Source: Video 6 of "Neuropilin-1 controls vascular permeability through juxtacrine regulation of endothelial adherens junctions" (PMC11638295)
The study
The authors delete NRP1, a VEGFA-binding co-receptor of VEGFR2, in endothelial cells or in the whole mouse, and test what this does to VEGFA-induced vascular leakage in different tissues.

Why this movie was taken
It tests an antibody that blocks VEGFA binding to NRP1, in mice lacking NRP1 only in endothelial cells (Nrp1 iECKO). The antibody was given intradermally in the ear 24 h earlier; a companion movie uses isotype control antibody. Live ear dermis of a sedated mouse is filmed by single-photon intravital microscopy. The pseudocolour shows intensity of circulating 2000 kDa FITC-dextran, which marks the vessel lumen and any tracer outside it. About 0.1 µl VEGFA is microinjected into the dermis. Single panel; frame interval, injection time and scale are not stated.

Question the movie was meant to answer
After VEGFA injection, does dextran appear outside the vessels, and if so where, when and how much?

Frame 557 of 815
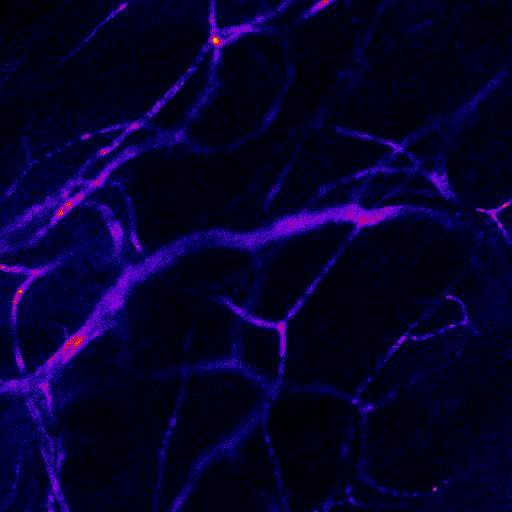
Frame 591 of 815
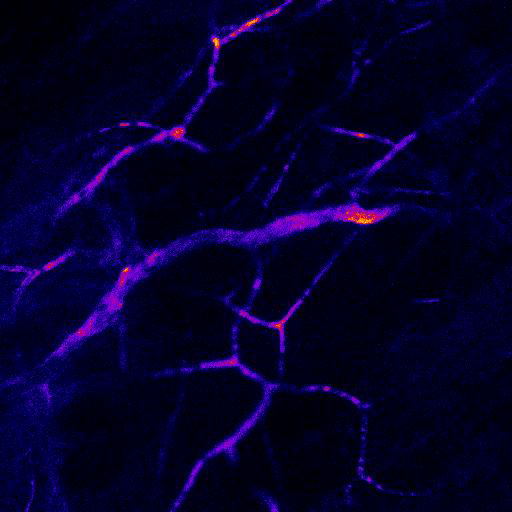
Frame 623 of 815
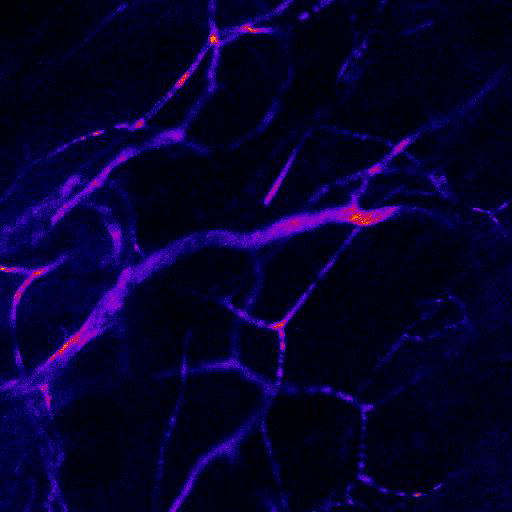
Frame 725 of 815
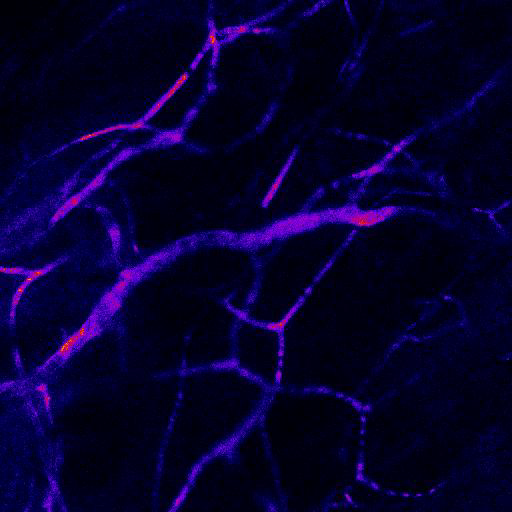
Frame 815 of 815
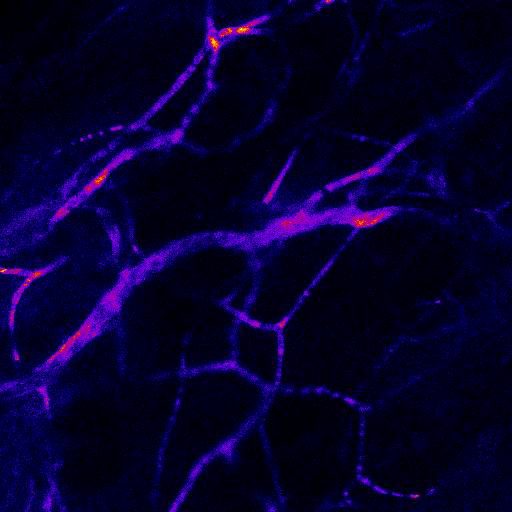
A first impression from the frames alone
A venular segment that had stayed tight opens late, with no preceding jolt, while the earlier leaks are on a plateau. Seen: this interstitium is dark through about frame 768. A smooth cloud then forms against one wall and is still growing at the end, while the opposite wall stays sharper and the vessels hold position. Known: VEGFA leakage in ear skin is usually early and transient. Inference: one vessel can have open and apparently resealed segments hundreds of frames apart. This could reflect slow VEGFA arrival, local leukocyte action, injury or light damage. It is the fastest leak seen and the recording ends before its peak, so total leakage is underestimated.

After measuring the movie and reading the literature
A quiet vein segment springs a late leak
In one movie of a mouse ear, a stretch of a small vein that had stayed sealed began to leak a very large dye long after the first VEGFA-triggered leaks had stopped growing, and it was still leaking when filming ended; why is unknown.

First, what could not be tested: why the leak happened. There is no VEGFA-arrival tracer in this movie, no vehicle or light-only control and no leukocyte label. One test that could be run counted against the simplest cause. If VEGFA had spread outward along the venule, the wall between the early leaks and the late one should have opened in between. It did not: those strips show no late rise.

What is seen is one late leak in one movie. The tissue between the tip of a short capillary and the broad venule is dark until about frame 769, then brightens about fivefold by frame 813. The signal begins along the upper wall and spreads outward as a smooth front, strongest over about 60 pixels of wall. The field is steady to 0.32 px between analysed frames, and the last jolt was about 180 frames earlier. The lumen brightens only 10-20%. A defocused vessel or bleed-through would not do this, so I take the leak as real.

Other parts of the reading need trimming. The early leaks peak near frame 395-420 and then slowly decline, so 'plateau' is fair, but resealing is not shown. The late leak is not clearly the fastest. It is mainly one-sided, yet weaker signal appears below the segment's left end late on. Next to the wall it is levelling off, while the whole cloud still grows at the end.

A delayed response to VEGFA in a locally more responsive segment remains my leading cause, at about 40%. The group's method paper gives a lag under two minutes, but only close to the injection; this site is farther from the first leak than that range and, by inference from the figure, opens roughly 6-12 minutes after injection. Light or flow injury and leukocyte action are nearly as likely. The neighbouring branch fills only after onset, so its filling was not the trigger.

None of five other movies shows such a late site, though confluent leakage, brightness steps or short length limit that search. The isotype companion does open site by site, earlier in its movie, so staggering is not peculiar to the antibody.

The paper does not report this event. Its stills stop at 200 s and its plot counts sites; the correction concerns another panel. This is a late example of a familiar focal venular leak. Its use is a caution that early stills can miss late sites; whether blocked leakage is partly delayed cannot be decided from one site.

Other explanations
(a) Light or handling damage, or a local flow/pressure change, about 25%. For: late, after long illumination, highly local; unexplained correlation dip at frame 759; luminal pulses just before onset. Against: the neighbouring branch brightens only from about frame 791, after onset, so its filling did not start the leak; no such late leak in other movies, with limited power. No light-only control.
(b) Leukocyte or mast-cell opening, about 25%. For: discrete onset near a branch junction, intervening wall tight. Against: no cell label, no adherent shadow recognised.
(c) Out-of-focus vessel, drift or display artefact, about 4%. For: tip-sharpness index falls 0.25 to 0.18 at the end, though the cloud adds background. Against: sub-pixel stability, outward front, dark tissue elsewhere flat at 2.8-2.9, neighbouring wall strips unchanged.
(d) Luminal brightening bleeding outward, about 3%. For: lumen up 10-20%. Against: too small and mostly one-sided.
(e) Reopening of an earlier leak: not supported; this spot was dark in all windows from frame 1.

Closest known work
PMC6048163 (passages opened), Honkura 2018, the assay's method paper and nearest known. Same: intradermal VEGFA164, ear dermis, 2000 kDa dextran, focal venular leaks with lag and duration. Differs: lag under 2 min within 50-100 µm of injection, leakage lasting 6-12 min; the passages read describe no new site after others stopped. Left as new: one example of a site opening after the first sites had stopped growing.
PMC9348850 (passages opened), Claudin5. Same: ear-skin leak sites and lag. Differs: histamine, lag about 3 min, no late site in passages read.
PMC11638295 (source, passages opened): same movie, reports site counts only.
PMC4737874, PMC9672103 (not opened; abstract openings): relevant only to the leukocyte rival.
Search for delayed or asynchronous venular leaks found nothing closer.

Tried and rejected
'Fastest leak seen': depends on the measure, fails on integrated rate. Simple outward VEGFA wave along the venule: not seen in the wall-strip scan. Strict one-sidedness: fails at the end. Drift, jolt or duplicate frames: none found. Luminal brightening: too small. Dilation: width gain is one-sided and coincides with the cloud. Mid-movie gains in the iKO movie: step with whole-field brightness near frames 601 and 921, not counted. A 'far bg' box crossed a vessel and a first early-leak rate included vessel pixels; neither is used for rates. Frame interval not established.

